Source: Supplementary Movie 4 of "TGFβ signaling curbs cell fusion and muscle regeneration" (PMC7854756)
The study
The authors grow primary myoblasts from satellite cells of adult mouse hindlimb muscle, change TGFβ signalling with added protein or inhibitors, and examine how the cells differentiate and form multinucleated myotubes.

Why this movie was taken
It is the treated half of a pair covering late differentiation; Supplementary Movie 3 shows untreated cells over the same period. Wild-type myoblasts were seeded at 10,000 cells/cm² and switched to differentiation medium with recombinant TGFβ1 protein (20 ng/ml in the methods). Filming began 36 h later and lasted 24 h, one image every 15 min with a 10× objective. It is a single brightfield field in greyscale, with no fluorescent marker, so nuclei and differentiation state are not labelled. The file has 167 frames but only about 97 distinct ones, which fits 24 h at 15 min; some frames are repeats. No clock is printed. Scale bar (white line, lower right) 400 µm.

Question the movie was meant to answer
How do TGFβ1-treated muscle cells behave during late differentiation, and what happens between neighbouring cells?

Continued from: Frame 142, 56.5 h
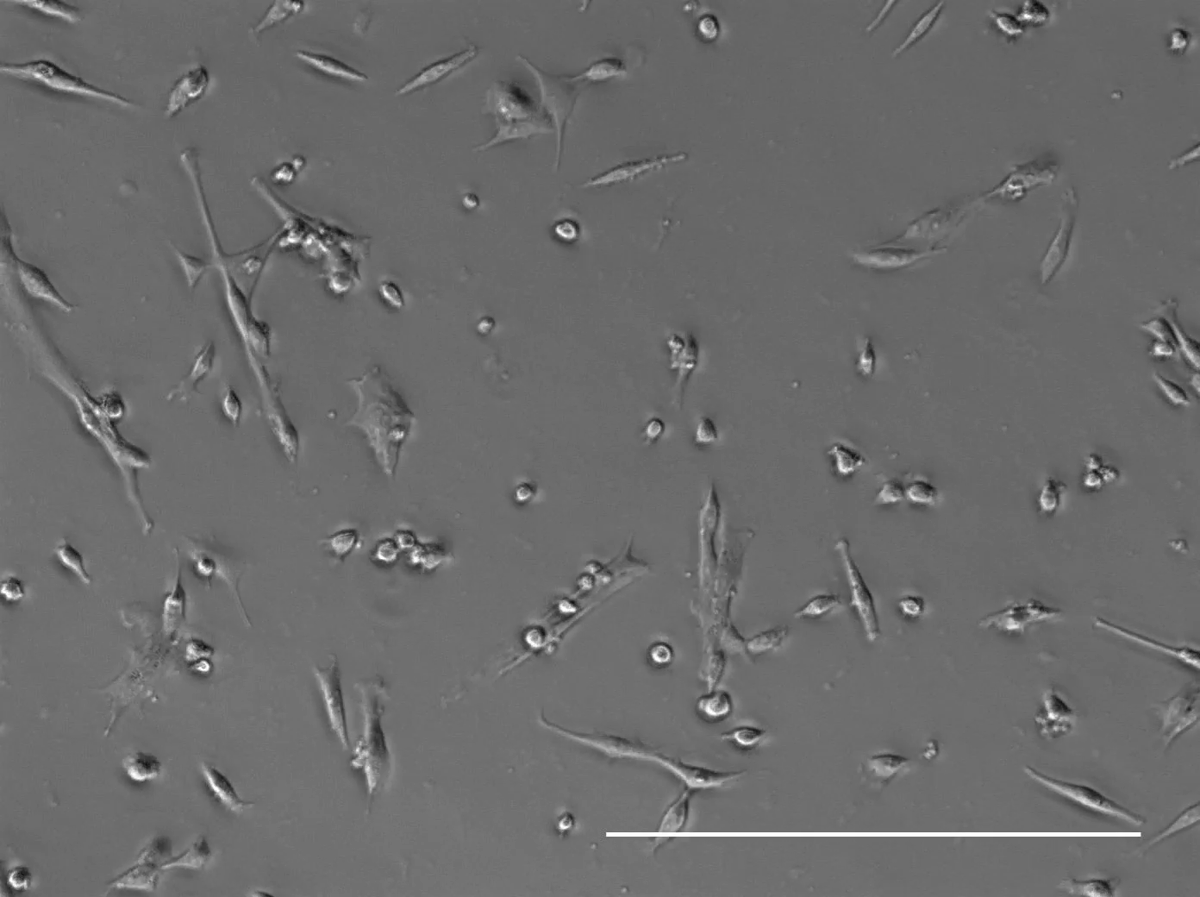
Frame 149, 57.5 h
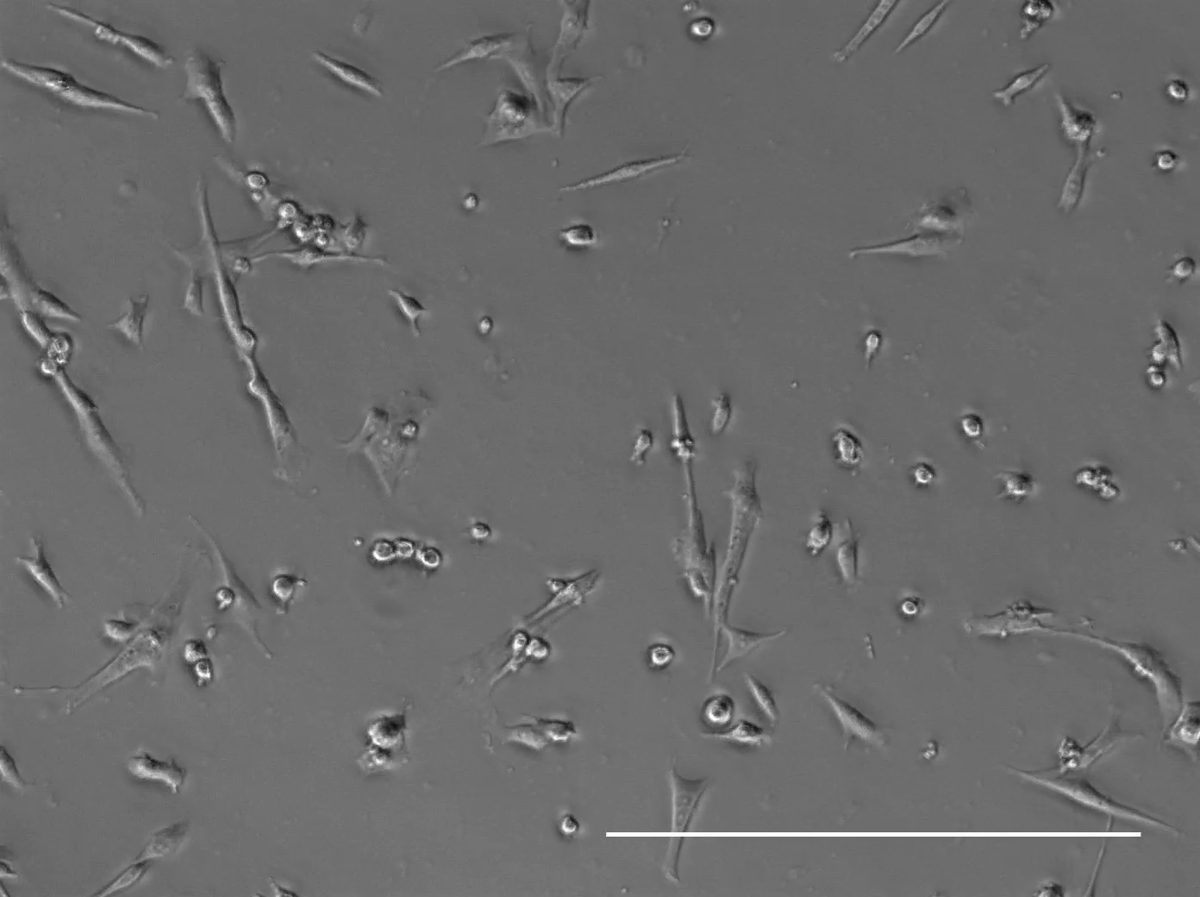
The TGFβ1-treated cells keep forming contacts that fail under tension, and the newest one is already lost. The chain near the bottom survives to 56.8 h, then comes apart by 57.2 h into separate cells, so it was adhesion. The central spindle and flat cell also peel apart from their tops, becoming two clearly separate long cells by 57.5 h.

The upper-left column, about 235 µm, now shows constrictions and rounded bodies along its lower half, and its lower end spreads into a thin, lamella-like fringe. This further favours several crawling, adhering cells, though a fused segment remains possible. Beside it at the left edge, a side body becomes flush with the lower shaft by 56.8 h, but bumps at 57.2 h make simple alignment plausible.

Elsewhere, a compact cell at lower right probably elongates to about 115 µm by 57.2 h, then recoils to about 70 µm. Near the right edge, cells link into a chain of roughly 200 µm, with a thin neck between their bodies.

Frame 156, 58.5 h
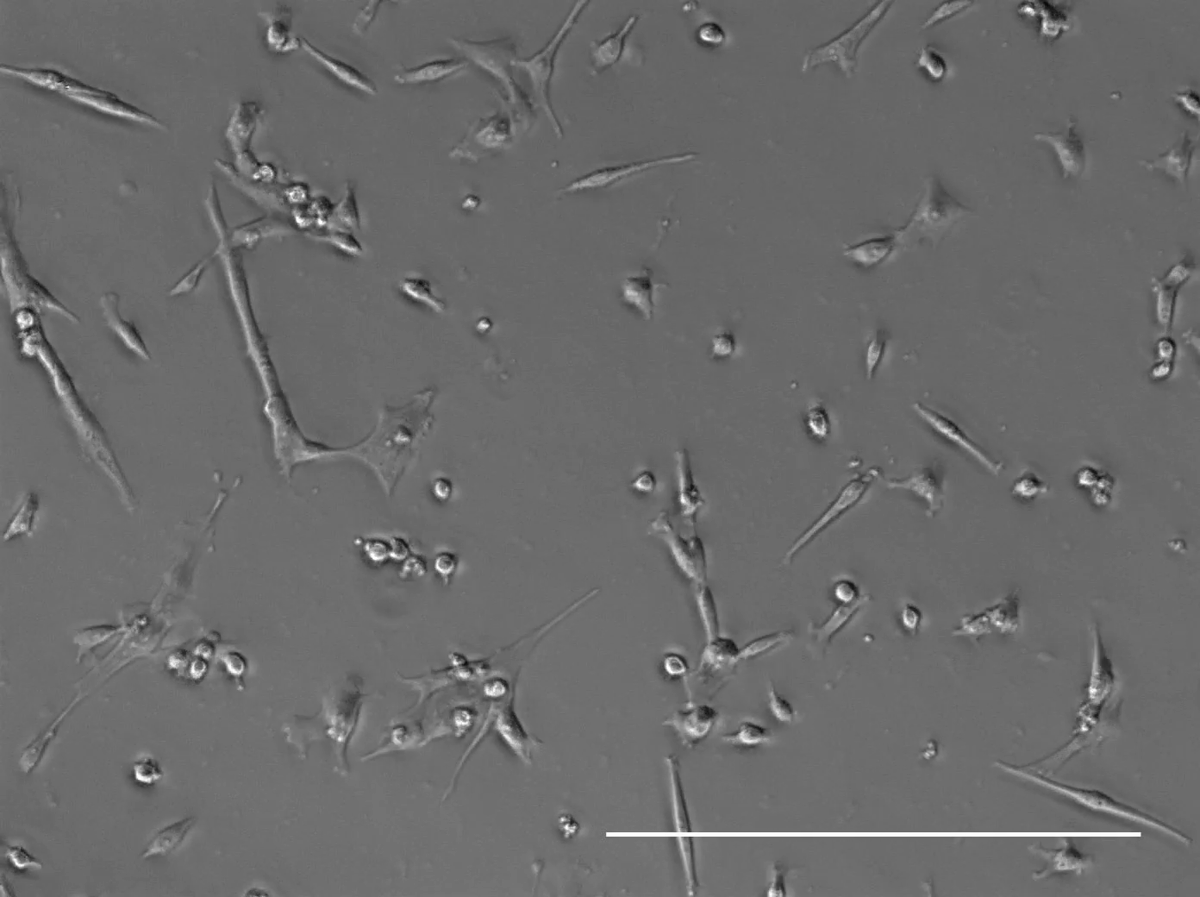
The TGFβ1-treated cells swap one set of contacts for another, and another chain fails. Near the right edge, the roughly 200 µm chain lasts to 58.1 h but is apart by 58.3 h, so its thin neck was adhesion rather than fusion. In the centre, the broad long cell draws its upper end down over the hour, from about 165 µm to a compact body by 58.5 h, probably by actomyosin contraction as that end loses grip. The spindle beside it shows a gap along its length at 58.3 h, so it was several cells.

The upper-left column turns smooth again along most of its shaft, about 220 µm, which keeps a fused segment possible. Its spreading foot meets a flat cell by 57.8 h and remains joined by a broad bridge at 58.5 h, though a joint near the foot suggests that part is a separate cell. The contact is new and durable so far, but not demonstrated fusion.

Below the centre, flat, spindle and round cells gather into a cluster with distinct bodies.

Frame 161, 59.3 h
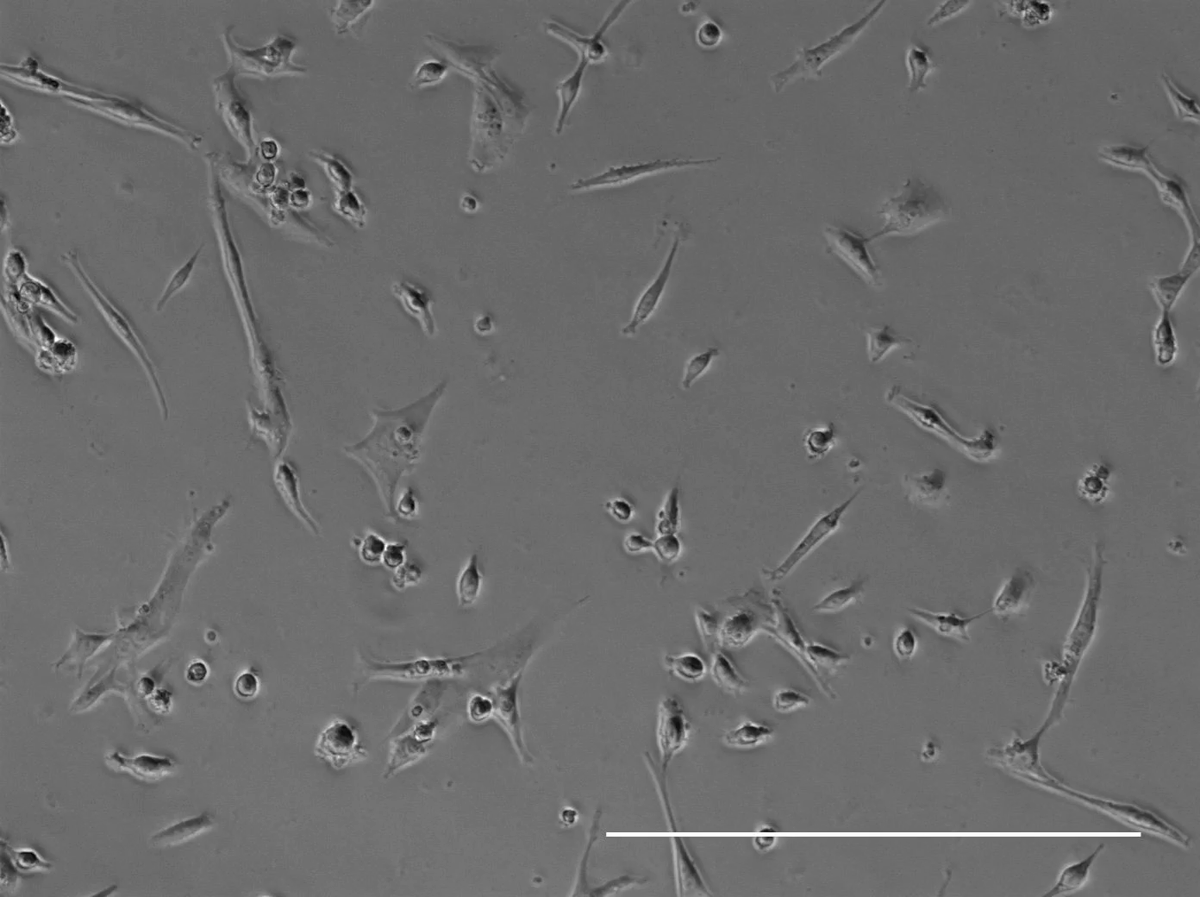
The TGFβ1-treated cells lose another long assembly by abrupt recoil. At the left edge, the body beside the round cells, at least 225 µm within the field, holds until 59.0 h, then is replaced by a bunch of separate rounded bodies by 59.3 h. A failed end adhesion under actomyosin tension fits this best, and suggests that much of it was adhering cells.

The upper-left column's bridge to the flat cell, which I called durable so far, is gone by 58.8 h. A spindle is distinct at its foot by 59.3 h, confirming separate cells there, while the long pair above extends to its top. The central chain also splits by 59.0 h. Yet a small spindle left of the column stretches from about 60 to 145 µm without visible merger.

At centre right, a compact cell meets a spindle's end by 58.8 h and looks nearly flush by 59.3 h, a new fusion candidate, although a focus shift then makes boundaries less reliable. At lower right, cells link into a chain of about 320 µm with visible necks.

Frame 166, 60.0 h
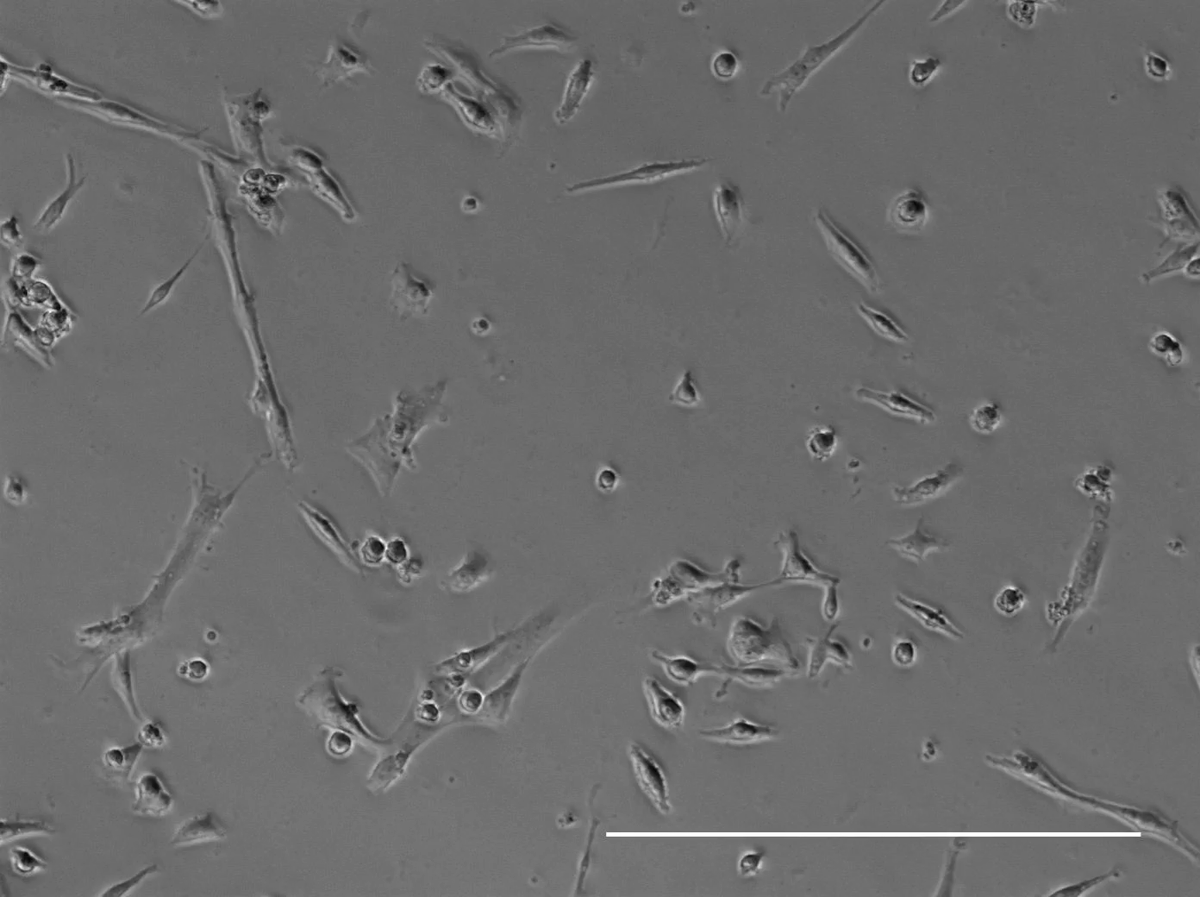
The TGFβ1-treated cells reach the end of the 24 h still adhering and separating, and the latest fusion candidate fails. At centre right, the nearly flush pair opens into two bodies joined by a waist at 59.6 h and is a spindle and a round cell by 59.7 h, so it was adhesion. The 320 µm chain at lower right breaks between 59.6 and 59.7 h; its upper cell recoils from about 175 to 115 µm, again fitting contraction after lost grip. The lone spindle at 145 µm shortens to about 65 µm, so that elongation was also reversible.

The upper-left column sheds its foot spindle, while the flat cell below sends a thin process to or close to its base. Its shaft of about 240 µm remains the main unresolved case.

Cells here moved, elongated and met repeatedly, yet no fusion was demonstrated. That points to limited fusion competence or failure after contact, though nuclear, membrane and differentiation markers would be needed to tell which.

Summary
Myoblasts deprived of growth factors normally exit the cell cycle, elongate, adhere and fuse through Myomaker and Myomerger, with help from actin remodelling. Here, under TGFβ1, the early steps stay active while lasting merger is rare or absent. At 36.0 h most cells are separate spindles or round bodies, with a few long bipolar cells. From 36 to 49 h neighbours repeatedly meet, align and part; the long body near the bottom, the strongest early fusion candidate, sheds a flank cell and is lost from view at 48.5 h. From 50 to 52 h cells elongate strikingly, including one that stretches alone from about 45 to 155 µm, then shortens by 52.6 h. From 53 to 60 h chains of up to about 320 µm form and come apart, their pieces shortening, probably because actomyosin tension overcomes adhesion. The upper-left column, about 240 µm long, survives to 60.0 h but switches between smooth and lumpy. The population ends much as it began: mostly individual, motile cells, some gathered in clusters with distinct bodies.

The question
TGFβ1-treated cells stay motile, elongate reversibly and touch neighbours often, but most contacts I could follow end in separation rather than visible fusion. Even smooth-looking joints failed: a docked pair that seemed continuous at 47.1–47.8 h was two cells by 48.1 h, the bottom body of 50–53 h separates by 53.6 h, and the nearly flush pair of 59.3 h by 59.7 h. Lack of movement or encounters is therefore an unlikely main limit. The untreated movie, filmed over the same period after the same seeding, ends with the field crossed by long, aligned strands, many over 200 µm, so seeding density and culture time alone do not explain the shortage; that is one field per condition. This movie can't show whether cells are differentiated but blocked at fusion, or exclude fusion in the upper-left column. In C2C12 cells, knocking down TGFβ-pathway genes mostly affected fusion more than myogenin expression (PMC7854724), which makes a block at fusion plausible.

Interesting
1. Long assemblies shorten abruptly when an end detaches (52.6, 56.5, 59.3 h). Excess contractility or weak adhesion might pull partners apart before membranes merge. The recoil is clear; its role in limiting fusion is a guess. Traction-force imaging, laser cutting and low-dose blebbistatin, with fusion scored, would test it.

2. Some round cells stay put while others crawl: one below the centre holds within about 10 µm of the same place in every image from 36.0 to 58.0 h, then flattens and, by 58.5–59.3 h, appears to spread and move off. That argues against a dead cell and for a poorly spread or quiescent, reserve-like one; such non-fusing reserve cells are known from human myoblast cultures (PMC5471254). I am confident of the long stillness and fairly sure the same cell moves off. Tracking, then Pax7 and myogenin staining, would test this.

3. Small cells cling to and apparently move along longer bodies, notably the upper-left column (51.6–60.0 h), where a round cell looks flush at 52.6 h and is distinct again by 52.7 h. Alignment may be preserved while fusion fails, or the column may hide a small myotube. The association is clear; its meaning is uncertain. Mixed two-colour cells with membrane and nuclear labels would reveal cytoplasmic mixing.

